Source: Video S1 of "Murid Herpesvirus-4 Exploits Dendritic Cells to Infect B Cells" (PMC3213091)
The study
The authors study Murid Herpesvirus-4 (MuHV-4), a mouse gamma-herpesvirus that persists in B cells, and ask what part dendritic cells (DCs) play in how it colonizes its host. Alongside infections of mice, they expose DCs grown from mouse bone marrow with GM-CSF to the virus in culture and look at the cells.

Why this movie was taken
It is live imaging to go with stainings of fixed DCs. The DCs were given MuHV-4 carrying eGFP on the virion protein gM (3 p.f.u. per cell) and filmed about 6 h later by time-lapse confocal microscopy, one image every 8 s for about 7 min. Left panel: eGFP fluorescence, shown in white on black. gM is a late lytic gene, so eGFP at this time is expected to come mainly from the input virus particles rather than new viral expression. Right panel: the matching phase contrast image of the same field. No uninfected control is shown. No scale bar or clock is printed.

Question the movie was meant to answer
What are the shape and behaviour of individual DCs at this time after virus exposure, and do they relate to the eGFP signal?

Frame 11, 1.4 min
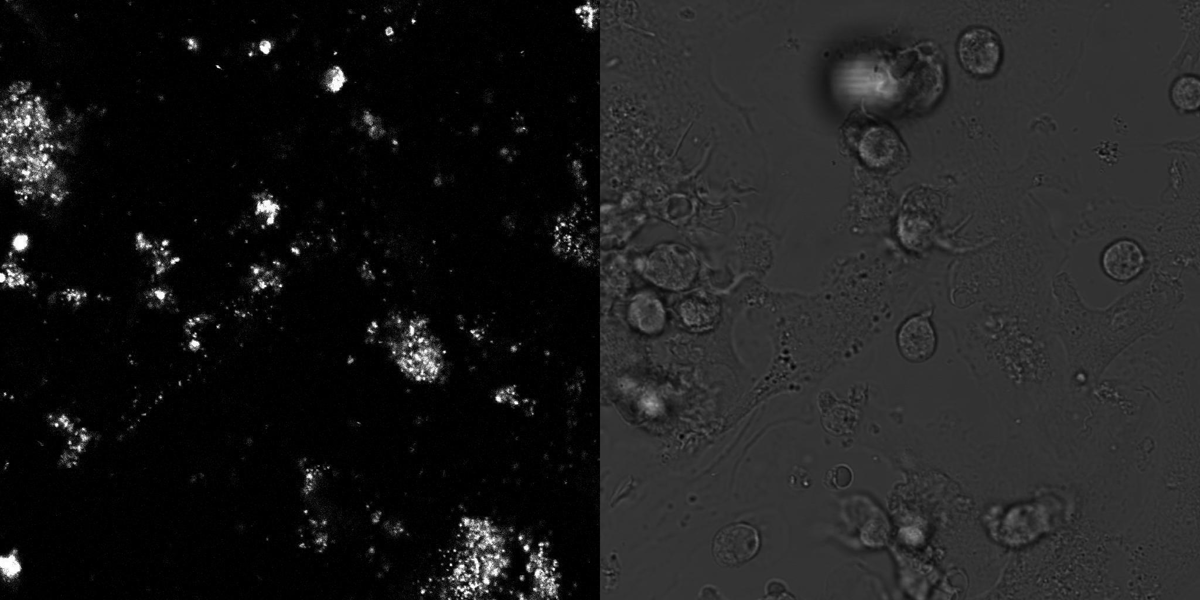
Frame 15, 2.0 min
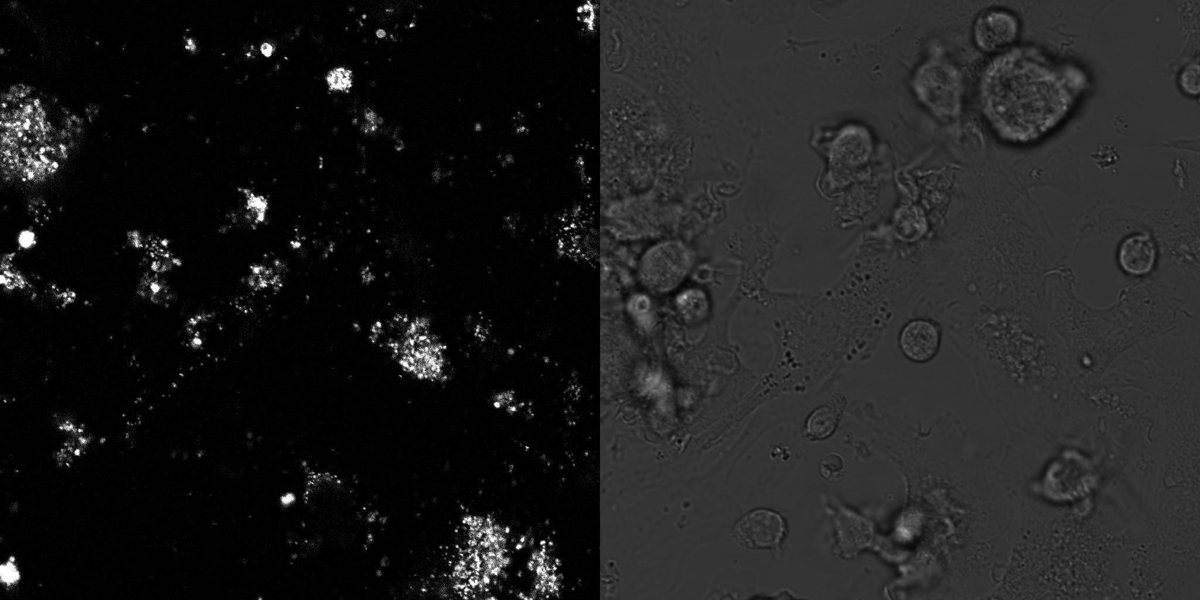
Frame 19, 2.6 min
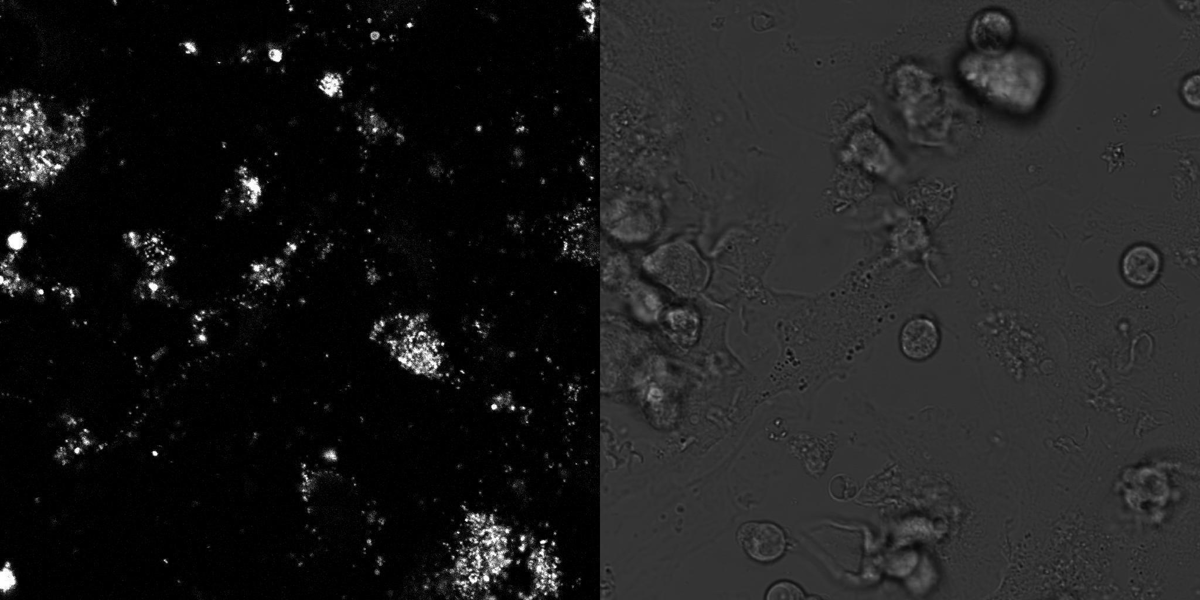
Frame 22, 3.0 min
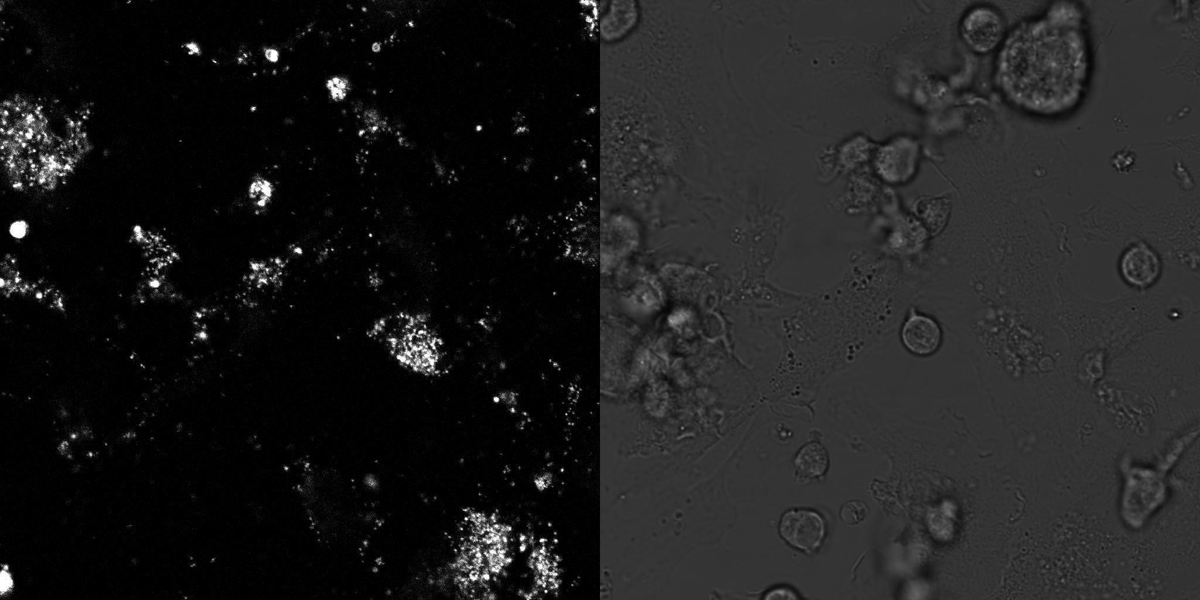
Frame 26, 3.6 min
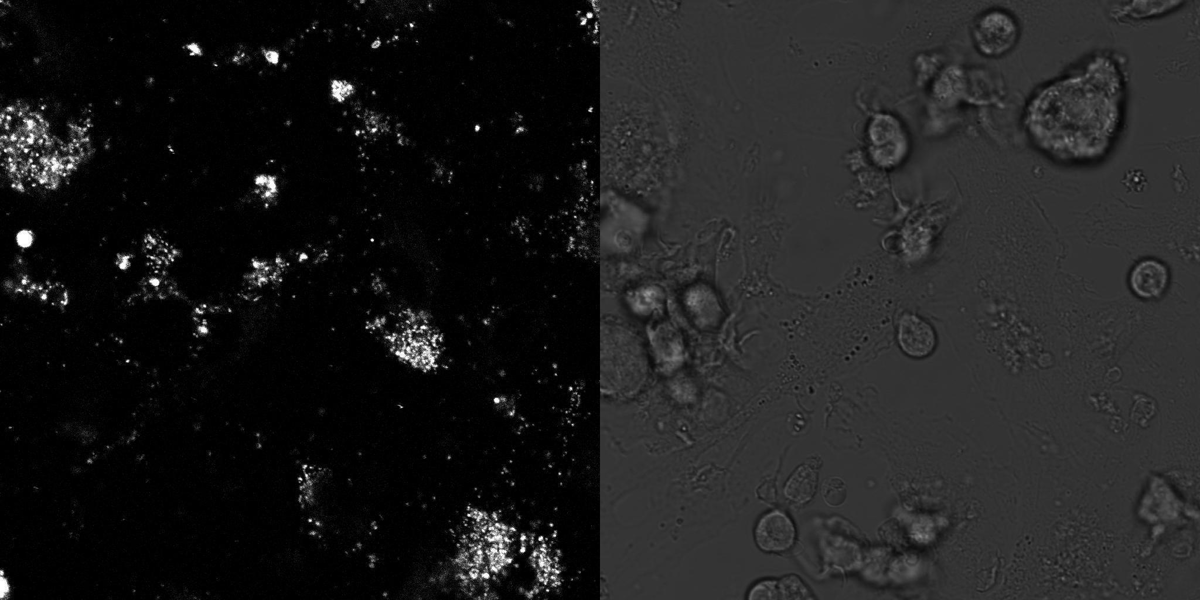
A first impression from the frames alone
A labelled cell edge empties while a long beaded line of gM joins it to the central labelled cells. Frames: from about 1.1 to 2.3 min gM puncta form a nearly straight dotted diagonal several round-cell diameters long, matching a thin process with dark droplets in phase contrast. One end meets the labelled edge that loses nearly all its signal by 3.6 min. The other points to the central chain, where the gaps between patches fill with puncta from about 3 min. The notes report these separately. Inference: virion-bearing endosomes may be carried along one process from the periphery toward a cell body, emptying the edge. Established knowledge: endosomes can move inward on microtubules by dynein over such times. Retraction of the whole sheet, or the process crossing the focal plane, would look similar.

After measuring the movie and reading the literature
Virus dots stream along one cell process
On one thin arm of one flattened dendritic cell, dots of labelled virus protein drift slowly one way for about two minutes, but they do not explain why a nearby bright cell edge goes dark.

The first reader joined three sights in the 6 h dendritic-cell movie: a beaded line of gM-eGFP puncta, an edge that goes dark, and a central group whose gaps fill. Each exists, but the evidence does not make them one route.

The line is real and its beads move. Around frames 8-21 puncta lie in a row on a thin process of a flattened cell. Of 21 tracks, 14 go toward the central group, none the other way, 7 are slow. Away from the edge the kymograph shifts +1.97 px per frame, or +1.68 after removing background drift, p=0.001 in both. This is 1 of 6 rows tested in this movie; the other five do not stream, nor does this line after frame 24. On four lines of the 20 h movie nothing exceeds drift-like shifts. So the claim covers one process, for about two minutes.

The droplets seen in phase are not the puncta: they carry no excess eGFP and stay still as beads pass.

The edge does not empty into the line. Near the edge, flow is +0.08 px per frame after drift removal. Density and speed allow about 7k units against 84k lost (estimate). The central group is flat while the edge falls from 65.5k to 14.0k. The edge instead breaks up and shifts, leaving a dim haze, nearly halving in one 8 s step, while a phase droplet there changes contrast. I infer movement of an overlying edge, partly out of focus, but two image-sharpness tests did not support defocus and there is no z-stack.

What carries the beads is untested. The central group also shifts the same way, at +0.89 px per frame, so bulk movement of cell or membrane remains possible. With round cells assumed to be 8-12 um, bead speed is about 2.4-8 um/min, overlapping actin retrograde flow (1-5 um/min) only at its lower end. Endosomal transport is also open, since MuHV-4 enters late endosomes within 2 h in epithelial cells. Actin and tubulin labels, a surface/internal test and z-stacks would decide.

The source text and Figure 7 report flattening, motility and processes, not particle transport. Virus surfing is known for papillomavirus and herpes simplex. What is left is, at most, a single new case of a known kind, with the more striking 'emptying' claim rejected.

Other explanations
Endosomes on microtubules (first reader), about 25%: direction fits, and MuHV-4 reaches late endosomes within 2 h in epithelial cells; slow steady non-reversing motion fits less well but is not excluded. Retraction, stretching or bulk shift of the process or an overlying membrane, about 25%: for, the central group shifts the same way at +0.89 px/frame and process texture in its thin part is too unstable to test (correlation 0.16-0.41); against, droplets and texture in the wider part stay still (+0.02 to +0.18 px/frame) while puncta pass. Focal-plane crossing, under 5% for the motion: focus drifts (droplets dark to bright by frame 34) and may make the line appear and fade, but beads are followed for 17-20 frames. Stage drift, under 5%: survives subtraction. Bleaching of the edge: against, other bright patches stay near maximum to frame 26. Edge drained down the line, about 3%: no flow after drift subtraction near the edge, wrong timing, too little flux.

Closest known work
Nearest, opened: PMC2518865, HPV-16 particles carried along filopodia and retraction fibres at 2.2 um/min by actin retrograde flow in HeLa and HaCaT cells, with actin imaging and drugs. Same: slow one-way bead motion on a protrusion. Left as new: MuHV-4 gM-eGFP and a dendritic cell about 6 h after exposure, one process, no mechanism. Opened: PMC10704452, review stating HSV surfs along filopodia. Opened: PMC3755512, MuHV-4 uptake to late endosomes in fixed epithelial cells. Opened: PMC3447751, gM-eGFP virion binding by cytometry; no live imaging in the passages read. Abstract only: PMC9018114 (HCMV virions on filopodia); PMC3369929 (HIV filopodia in infected DCs, egress). Seven searches found no MuHV-4 streaming in DCs; this is weak evidence of absence.

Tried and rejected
Edge-to-line transport (budget, timing, no near-edge flow). Sharpness ratio and autocorrelation width as defocus tests: neither supports defocus. Point tracking against 3 shuffles: too weak, replaced by kymograph correlation with 1000 shuffles, drift subtraction and strips elsewhere. Patch registration in phase: unusable, cells cross it. Phase texture on the thin part of the process: correlation too low to decide retraction. Other rows and Video S2 lines as repeats: none convincing.

